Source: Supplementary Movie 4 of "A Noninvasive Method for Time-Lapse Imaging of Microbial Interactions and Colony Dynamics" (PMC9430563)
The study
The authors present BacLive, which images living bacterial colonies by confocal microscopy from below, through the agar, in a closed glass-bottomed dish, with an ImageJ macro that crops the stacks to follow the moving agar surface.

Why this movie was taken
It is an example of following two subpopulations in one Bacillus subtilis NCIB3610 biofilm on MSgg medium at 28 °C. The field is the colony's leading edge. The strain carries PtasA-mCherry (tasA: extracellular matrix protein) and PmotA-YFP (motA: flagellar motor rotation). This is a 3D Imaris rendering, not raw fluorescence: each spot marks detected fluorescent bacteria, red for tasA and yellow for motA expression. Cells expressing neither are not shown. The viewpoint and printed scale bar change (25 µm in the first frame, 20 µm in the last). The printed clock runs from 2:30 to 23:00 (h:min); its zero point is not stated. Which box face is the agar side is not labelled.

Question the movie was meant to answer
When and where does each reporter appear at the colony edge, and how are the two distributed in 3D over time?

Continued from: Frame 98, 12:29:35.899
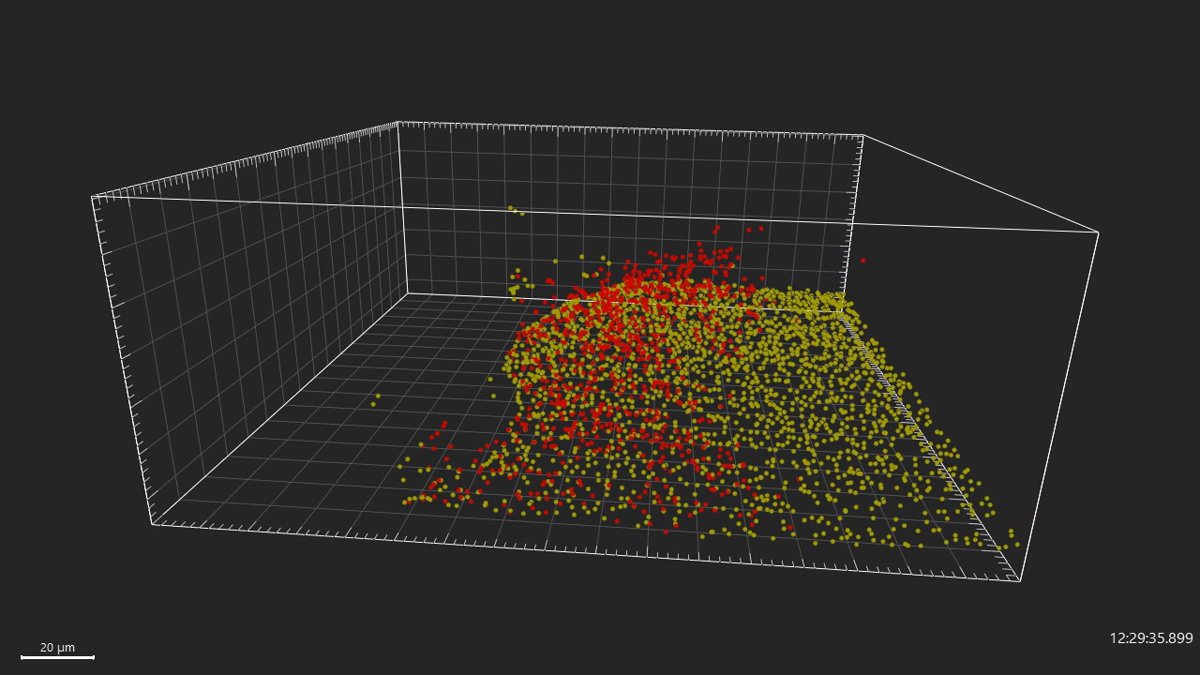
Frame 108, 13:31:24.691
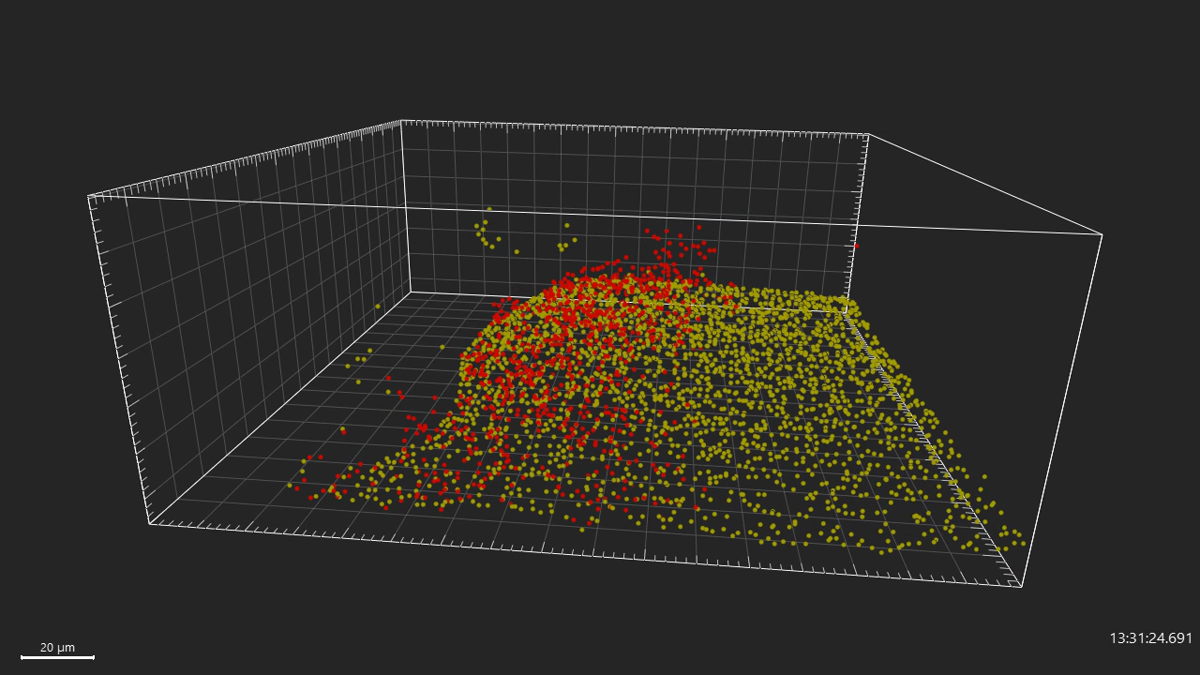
The colony edge keeps expanding unevenly, and cells expressing the matrix programme now help lead its fastest part. In three updates, by about 12:36, 13:00 and 13:31, the near tongue gains roughly 20-25 µm and the far bulge perhaps 15 µm, with mostly tasA-positive cells at the tongue's tip. This weakens motA expression as a marker of the foremost cells, and fits growth-driven spreading, in which cells need not swim to lead.

The tasA-rich belt's rear limit also moves inward. TasA-positive cells shift forward by about 4 µm per update, roughly 8 µm per hour, whereas the motA-positive cells behind the belt hold their positions. Growth and pushing therefore act mainly in a front zone, which slides away from a settled motA-expressing region. That region becomes about a tenth denser without inflow from behind, so its cells are probably dividing, switching on motA or becoming easier to detect. Ahead of the margin, several motA-positive cells are now joined by a few tasA-positive ones, probably the sparse fringe of a colony front whose other cells are undrawn.

The high motA-positive group moves forward and appears to rise while the tasA-positive cap does not, so the whole stack is not simply shifting. Local thickening is plausible, but perspective may contribute.

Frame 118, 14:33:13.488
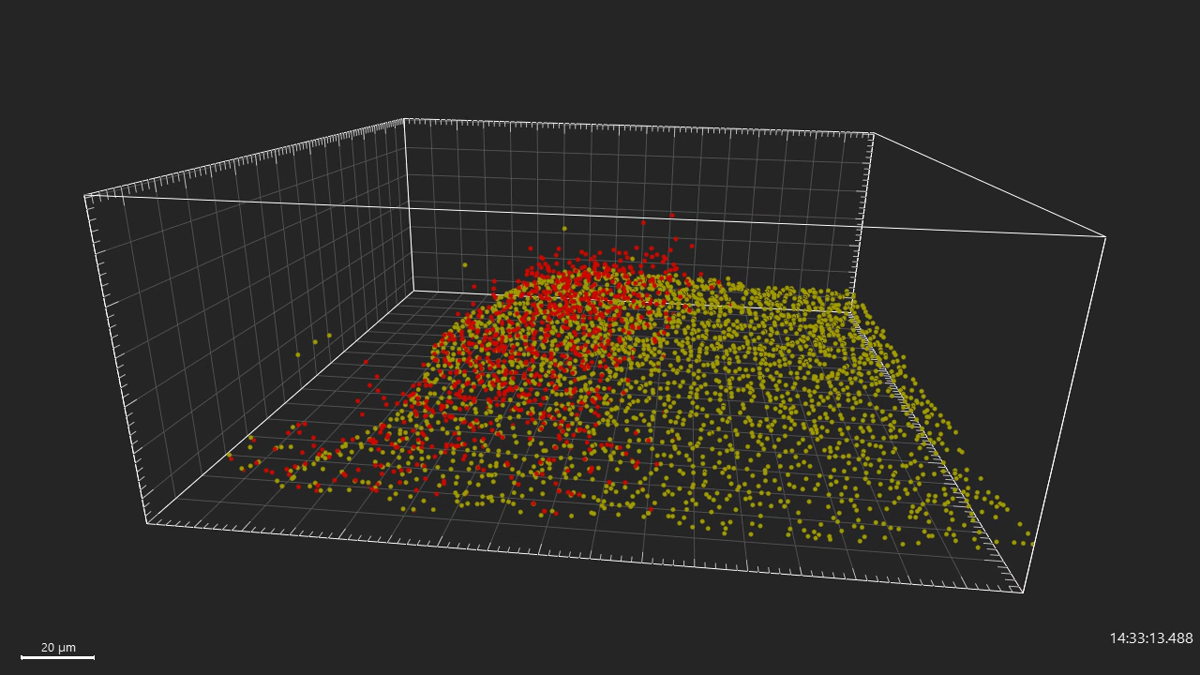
The colony edge keeps expanding, and cells expressing the matrix programme now occupy more of its advancing face. In two updates, by about 14:02 and 14:33, the near tongue gains roughly 10-15 µm and the far bulge about 10 µm. TasA-positive cells become denser down the bulge's leading slope, whose margin looked more evenly mixed before. They still shift forward by about 4 µm per update, so pushing from behind could carry them there, but division or new tasA activation may also contribute.

The high motA-positive group falls from about fourteen cells to one by 14:02, with only a few isolated high cells at 14:33. Stable YFP is normally lost by dilution over generations, so so abrupt a loss probably reflects displacement, missed detection or stack cropping, not programme switching. This weakens my local-thickening reading.

Behind the belt, motA-positive cells stay in place and their number levels off, so the settled region has stopped densifying for now. It grows in extent only because the belt's rear limit moves away from it.

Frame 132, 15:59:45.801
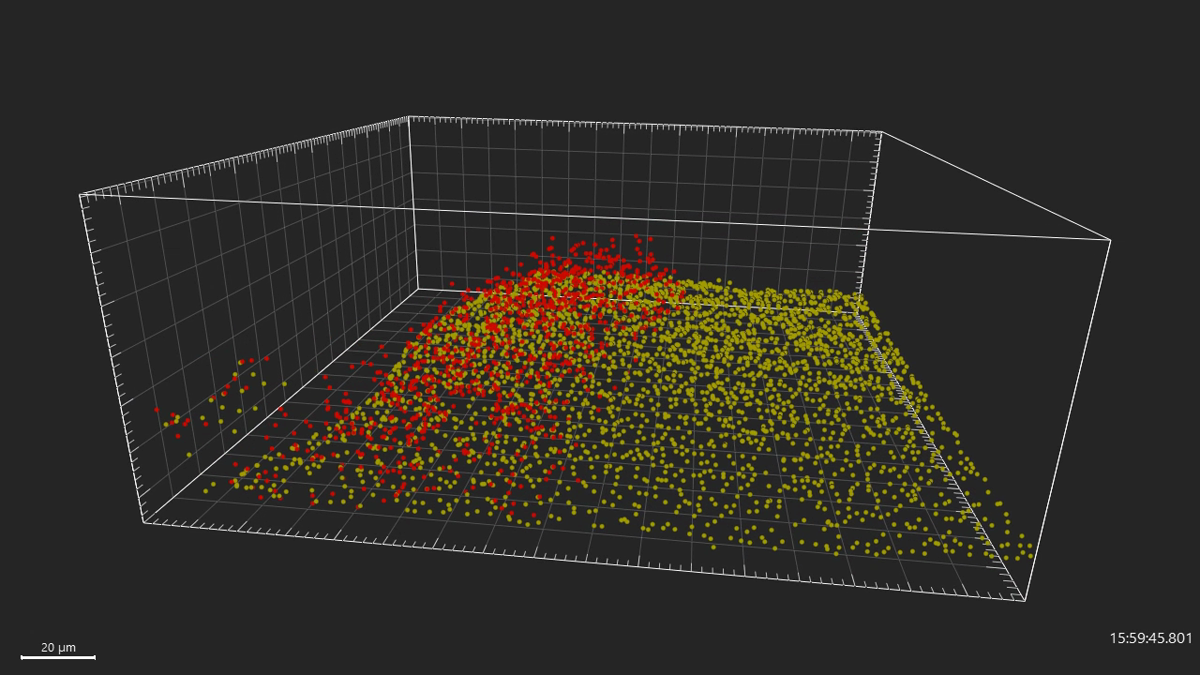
The colony edge keeps expanding, and a mixed group of cells expressing both programmes now sits apart from its leading tongue. In two updates, by about 15:04 and 15:35, the main margin gains roughly 10-15 µm. A tasA-rich group lies near the tongue at 15:04; by 15:35 about thirty tasA- and motA-positive cells lie ahead, with a gap behind. They project beyond the floor's edge, so they must be above it, perhaps by 10-20 µm near the box face. This could be a raised fringe joined through undrawn cells, a slope in the agar surface or a change in cropping; dispersal by swimming is not needed.

TasA-positive cells become slightly more numerous along the bulge's face and cap, by division, new activation or better detection. The belt's rear limit still moves inward, by about 10 µm.

MotA-positive cells behind the belt rise by about a tenth at 15:04 and still barely move, so this increase is local. It again points to division, motA activation or better detection in a settled region, and not to cells flowing in from the older colony.

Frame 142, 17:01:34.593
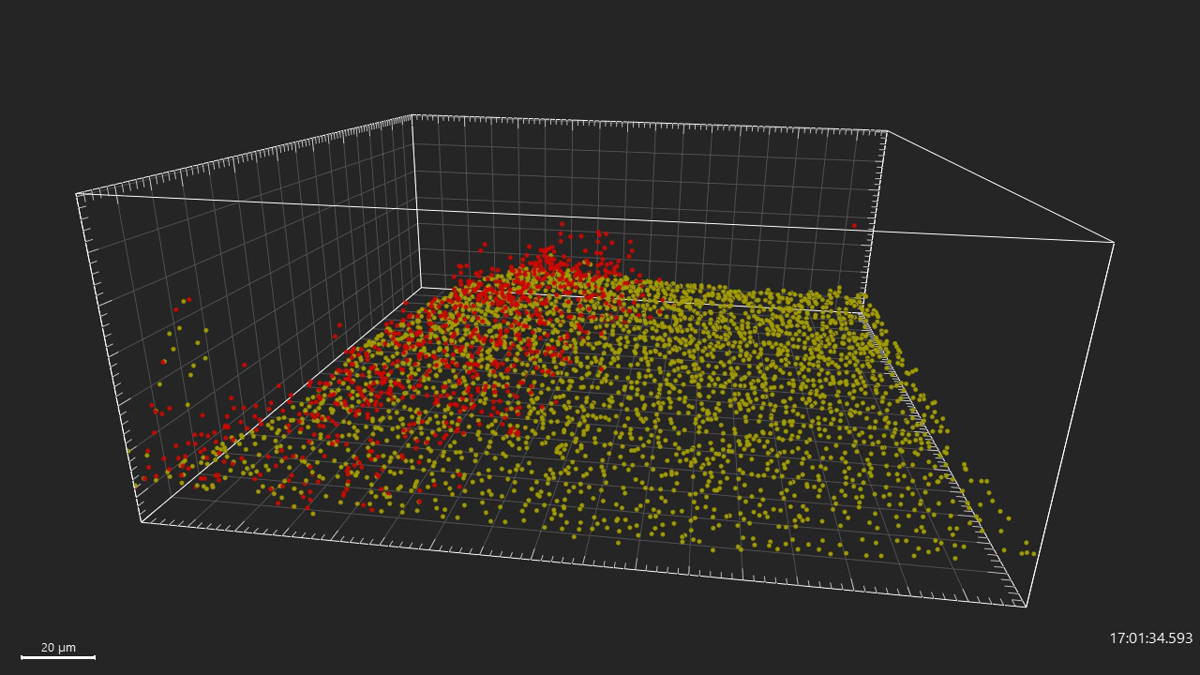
The colony edge has now crossed the floor at its near end, so some leading cells are probably leaving the imaged volume. In three updates, by about 16:06, 16:30 and 17:01, the near tongue gains roughly 15-20 µm and the far bulge perhaps 10-15 µm, turning the front into a straighter diagonal. TasA-positive cells stay numerous along this front and shift forward by about 3 µm per update, while the motA-positive cells behind the belt stay put. The belt's rear limit retreats faster than its cells move, so some tasA-positive cells there must also be lost from view or lose detectable expression. From here, detected numbers may understate growth.

The raised group ahead persists through all three updates, moving forward and higher, which makes chance false detections unlikely. By 17:01 its upper part has thinned to about ten mostly motA-positive cells, while tasA-rich cells below close much of the gap to the tongue. That favours a fringe of the same advancing front over separate colonists. Its rise could reflect a sloping agar surface, imperfect cropping or local lifting, none of which requires swimming.

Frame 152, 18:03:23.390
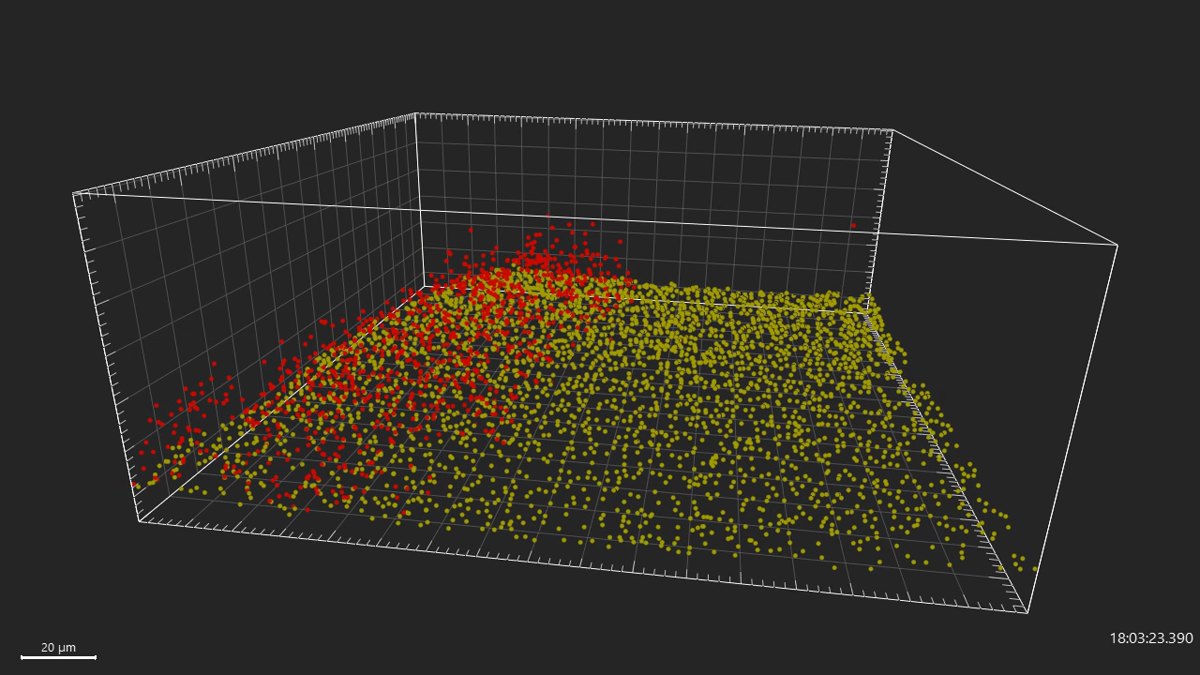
The colony edge is now running out through the leading side of the volume along most of its length, and cells expressing the matrix programme form a raised layer over it. In two updates, by about 17:32 and 18:03, tasA-positive cells increasingly project beyond the floor's leading edge, where the highest of the layer stand at least 15-20 µm above it, while motA-positive cells predominate in the lowest 5-10 µm. This strengthens the upper-layer tasA enrichment, now seen along much of the front and not only at the far cap. Upper cells may meet conditions favouring Spo0A activation, or tasA-expressing cells may simply be pushed upward as the edge thickens.

The high, mostly motA-positive part of the fringe falls to about three cells by 17:32 and none by 18:03, while tasA-rich cells below it rise and join the front. Exit from the volume fits its earlier forward motion, though missed detection is possible.

The belt's rear limit again moves inward, slightly. TasA-positive cells still slide forward while the motA-positive cells behind them hold their places, so transport within the front zone remains part of the explanation.

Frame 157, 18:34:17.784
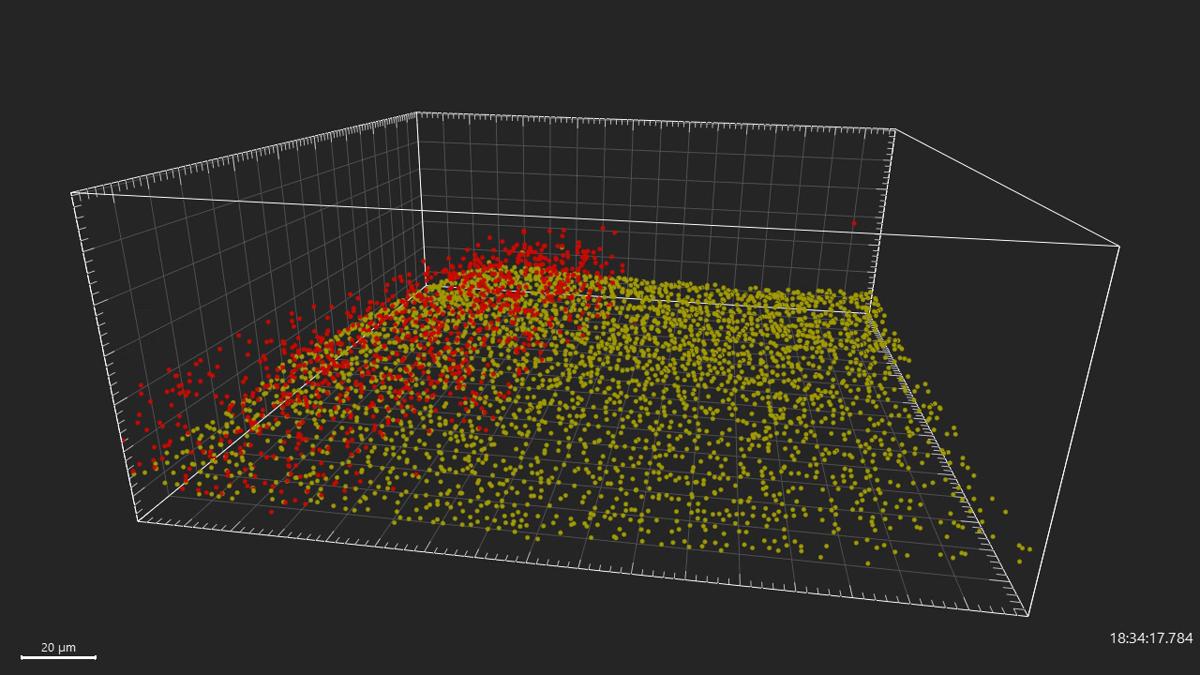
The colony edge takes one more step, by 18:34, and the part leaving the volume is now thicker. Along the middle of the leading side, the tasA-positive layer stands about 8 µm higher than before, at 20 µm or more. MotA-positive cells beneath it also project beyond the floor's edge and gain about 5 µm, so both programmes have gained height there. Thickening of the lower cells, or a thicker part of the advancing wedge reaching this face, would explain this better than new tasA activation alone, although a sloping agar surface could mimic it.

TasA-positive cells at the near end shift forward by perhaps 5-10 µm, and their rear limit moves with them. Total tasA-positive numbers look little changed, but cells leaving the volume could offset division or new expression.

At the opposite, entry side, motA-positive cells become about 15% fewer, mostly toward the near corner, although those that remain do not move. This may be the first sign of lowered motA expression or poorer detection in the oldest part of the field.

Raised tasA-positive cells also fill much of the remaining gap between the near fringe and the main front, further supporting one continuous edge over separate colonists.

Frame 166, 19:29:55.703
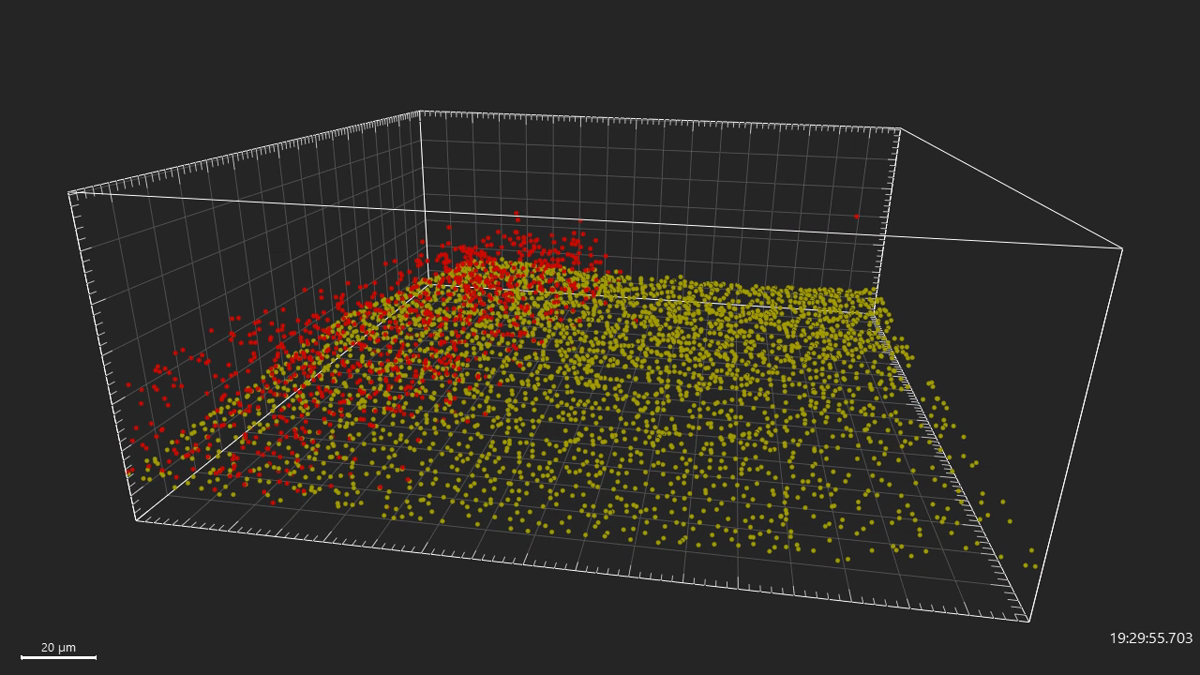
The colony edge makes one more growth-driven step, between about 18:59 and 19:11, and more of its tasA-expressing belt slides toward or out of the leading side. The belt and its raised far cap shift forward by roughly 5-10 µm. Their rear limit follows, so the belt within the volume narrows and exposes the settled motA-expressing cells behind it. Since the belt does not re-form behind, there is still no sign of widespread new tasA activation in the older, inner region. Detected tasA-positive cells seem level or slightly fewer, probably through exit.

TasA-positive cells remain uppermost, and along the leading edge their layer rises by another 5 µm or so, to about 25 µm above the floor, while the motA-positive cells under it stay near 10 µm. The added height is therefore almost all matrix-programme cells.

Along the entry side, motA-positive cells thin further, with about a third fewer near the near corner. Those still detected hold their places, so they are not being carried off; lowered motA expression, cell loss or poorer detection is more likely. No tasA-positive cells replace them.

One isolated tasA-positive spot, high above the far entry side, stays in nearly the same place. It may be a fixed particle or a false detection.

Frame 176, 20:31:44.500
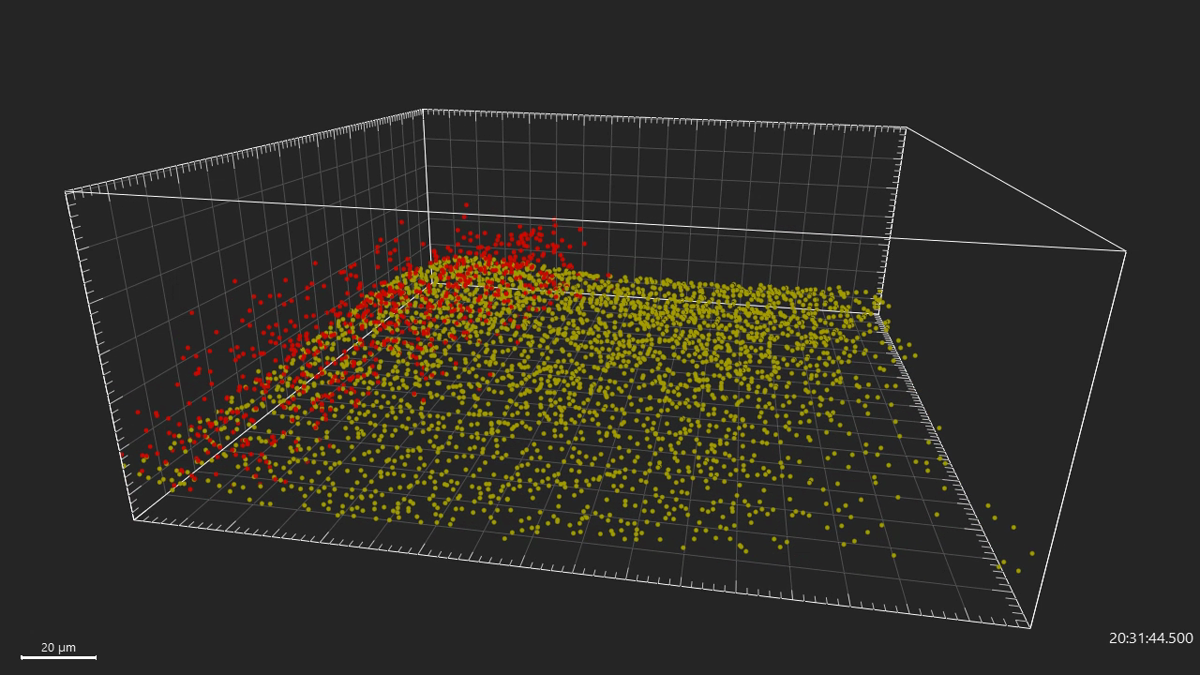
The colony edge keeps pushing out through the leading side, and the tasA-expressing belt is leaving with it faster than it is replaced. In three updates, by about 19:36, 20:00 and 20:31, the belt's rear limit shifts forward by roughly 10-15 µm. Detected tasA-positive cells fall by about a fifth, as expected if exit outpaces division and new tasA activation within the volume. TasA-positive cells still lie above motA-positive ones along the leading edge, so the layering persists while the belt narrows.

MotA-positive cells still fill most of the ground behind the belt, but their thinning along the entry side continues at every update: about 40% fewer remain there than at 19:05, and half as many at the near corner. This steady decline now looks lasting. The remaining cells do not move, so the gap does not open because cells leave sideways. Falling motA promoter activity, loss of cells, a later state such as sporulation, or poorer detection could explain it. No tasA-positive cells replace them, so a switch to matrix expression is not supported.

The isolated tasA-positive spot is gone by 19:36, after recurring at nearly the same place through many updates. It was more likely a fixed particle than a random false detection.

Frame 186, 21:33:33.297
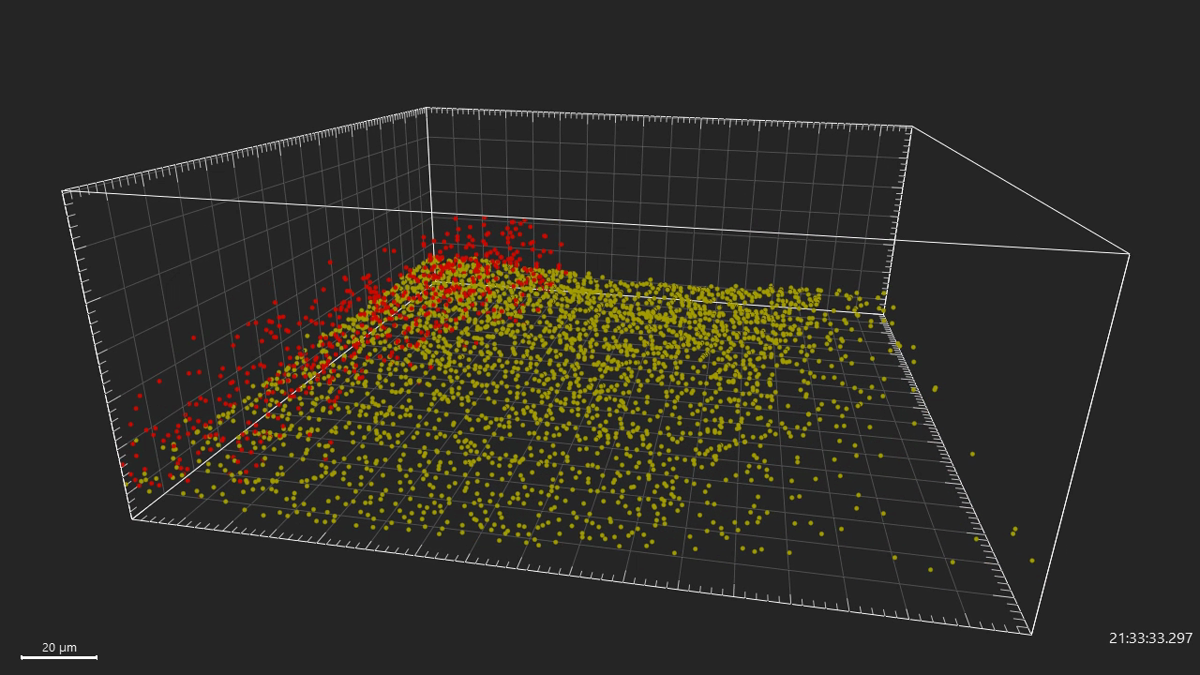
The colony edge keeps carrying its tasA-expressing belt out of the volume, while motA expression fades further behind it, so a third, poorly marked zone is forming on the older side. In two updates, by about 21:02 and 21:33, the belt's rear limit and far cap shift forward by roughly 5-10 µm. TasA-positive cells become fewer, especially the highest ones along the middle of the leading edge. Exit of the upper layer fits this, though flattening or missed detection could contribute. The cap remains tasA-rich over motA-positive cells.

MotA-positive cells stay dense centrally and at the far side, but along the entry side they hold level at 21:02 and then fall by more than 40% by 21:33, and the sparse area spreads inward. The cells still detected there keep their positions, so the zone forms in place and is not made of poorly marked cells arriving from behind. They may have lowered motA promoter activity, with YFP lost by dilution or breakdown, or entered another state; deeper colony could also hide signal. TasA expression does not replace it, so a local switch to matrix production remains unsupported.

